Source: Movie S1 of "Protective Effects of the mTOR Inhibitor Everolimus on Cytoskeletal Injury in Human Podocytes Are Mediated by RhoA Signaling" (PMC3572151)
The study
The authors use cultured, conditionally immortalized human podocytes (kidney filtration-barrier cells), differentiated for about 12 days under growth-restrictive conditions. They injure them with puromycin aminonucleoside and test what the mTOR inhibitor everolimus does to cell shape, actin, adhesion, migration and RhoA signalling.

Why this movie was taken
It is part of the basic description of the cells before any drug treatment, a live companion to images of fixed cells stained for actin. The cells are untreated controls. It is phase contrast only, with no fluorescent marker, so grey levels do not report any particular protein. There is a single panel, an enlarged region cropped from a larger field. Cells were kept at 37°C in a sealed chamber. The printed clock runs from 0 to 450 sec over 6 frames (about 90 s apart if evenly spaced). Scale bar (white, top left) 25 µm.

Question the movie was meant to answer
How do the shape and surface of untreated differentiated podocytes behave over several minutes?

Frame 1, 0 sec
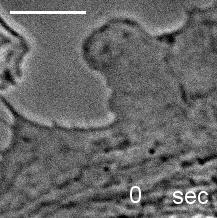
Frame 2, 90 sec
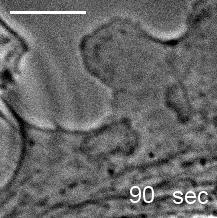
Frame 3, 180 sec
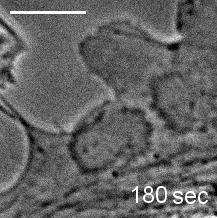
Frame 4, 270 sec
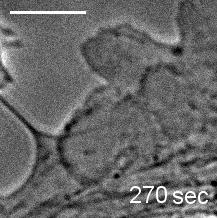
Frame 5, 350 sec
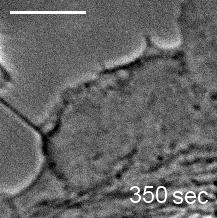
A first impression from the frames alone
Colliding ring ruffles lose their facing rims and become one domain. Frames: two dark contours separated by a narrow strip at 180 sec become one scalloped outer contour with a cusp at 270 sec, and the facing rims fade nearly to background. Established knowledge: circular dorsal ruffle fronts on fibroblasts annihilate and merge in this way. Inference: podocytes may support self-propagating actin fronts, a behaviour the background does not mention. One collision at 90 s spacing cannot separate an excitable from a bistable front.

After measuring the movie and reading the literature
Two ring-shaped ruffles fuse on a podocyte
In the single encounter filmed on one untreated human kidney podocyte, two spreading ring-shaped surface ruffles met between 180 and 270 seconds, lost the rims facing each other and became one larger ring, as colliding actin ruffles are already known to do on fibroblasts.

This is one encounter, in one cell, seen in two frames 90 s apart, with no actin label. The tests that would settle mechanism (an actin reporter, seconds-scale imaging, repeat collisions) cannot be run here, and the test of whether only facing rims disappear came out mixed.

What is seen is clear. On the thin edge of an untreated podocyte, two ring-shaped dark contours grow from 90 s and face one another at 180 s across a bright strip, 3.9 µm apart at the closest point and about 5 µm at the median. At 270 s a single scalloped outline with a notch encloses both areas, and by 350 s it lies along the cell margin.

Two measurements agree on the facing rims. Along hand-placed segments, the left one drops from a depth of 42.5 to 4.4 grey levels and the right from 45.3 to 15.8. In an angular scan, 9 of 9 facing sectors fall inside the null, while 15 of 15 sectors on the cell-margin side keep a dark rim, two of them only at the edge of one null. The non-facing part of the right contour, next to the lost part, advances about 4 µm and keeps its depth. Against this, the right ring's lower rim, next to the stress fibres, also cannot be recovered, and the left ring's lower-right rim weakens. A faint residual arc may remain.

The best reading is that two circular dorsal ruffles met and fused with loss of the colliding fronts. Fig 1B shows an actin-bright ring and arc in a fixed podocyte, and in fibroblasts the dark phase line of such ruffles marks peak actin; that this movie's contours are actin fronts is inferred. The main rival is rim decay unrelated to the encounter, which the lost stress-fibre side keeps alive and which is reported for strongly haloed fibroblast fronts. Self-propagation, excitability and bistability are untested.

The source prints these very frames in Fig 1C as 'two dynamic protrusions' and, in the passages read, does not mention fusion. The nearest paper opened, on fibroblasts, already reports that colliding ruffles lose their facing fronts and merge into one, and a later model reproduces it. Kidney epithelial cells are already said to form such ruffles. What is left is the cell type, and rims still strong at 4-5 µm where fibroblast fronts typically vanish at 12 µm: a hint from one event.

Verdict: real, ordinary in kind, low interest.

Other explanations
(a) Rim decay not caused by the encounter (decay at maximal extension, or on reaching the stress-fibre zone): about 16%. For: the right ring's lower rim and the left ring's lower-right rim also fade or cannot be followed; strongly haloed fibroblast CDR fronts tend to decay at maximal extension. Against: both facing rims go in the same interval, and the right contour changes abruptly from kept to lost where it starts to face the other ring.
(b) Membrane folds or thin sheets touching and flattening, no actin front: about 7%. For: phase contrast cannot report actin. Against: ring-like actin in fixed cells in Fig 1B, which is not the same cell.
(c) Fronts passing through each other between frames: about 4%. Against: no rim above the null inside either area at 270 s. A weak residue and 90 s spacing stop a firm exclusion.
(d) Imaging artefact: about 1%. Stable frames, same frames in Fig 1C. The clock reads 350 s in the movie but 360 s in the figure, and streaks cross the empty area at 90 s; neither affects frames 3-4.

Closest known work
Nearest, opened: PMC4289068 (Bernitt 2015). Same: phase contrast of CDRs on NIH 3T3 X2 fibroblasts without added PDGF; colliding CDRs lose the parts moving towards each other and the rest merge into one large CDR. Differs: fibroblasts, actin checked, denser sampling, typical annihilation distance 12 µm; here both rims are still strong at 4-5 µm. Its figures and movies were not viewed.
PMC5481797 (Bernitt 2017, opened): bistable-front model in which two circular fronts fuse into one.
PMC9264614 (opened): CDRs in Hep3B cells; says mouse kidney epithelial cells can form CDRs, citing Schell 2013 (podocyte N-WASP) and Bollee 2011, neither opened. 
PMC5589247 (podocyte ruffling by nephrin/ARF6), PMC11507850, PMC9127447: keyword passages only; no podocyte ring collision found.
A paper recalled from memory on CDRs as AKT platforms in glomerular podocytes was searched for and not found in the open corpus.
Left as new: the cell type for fusion, and a possible shorter approach distance, from one event.

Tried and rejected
Single line profile: rims too curved to read. Snapped paths: same ordering, but the null was loose in frame 4 (-35), so residual arcs are not called real. Hand segments were rechecked by an angular scan, which showed the left-bottom loss was partly a tracing failure but also that the right lower rim is lost or hidden by stress fibres. In the scan, left sectors 270-345 and right sectors 255-315 degrees at 270 s lock onto stress fibres in places and cannot be scored. Whole-frame registration is weak evidence on drift. Swept-zone texture falls (right zone 14.9 to 9.4, left zone 16.9 to 9.4 between 90 and 180 s) and stays low to 450 s, but mean grey does not separate inside from outside, so excitable versus bistable was not testable.

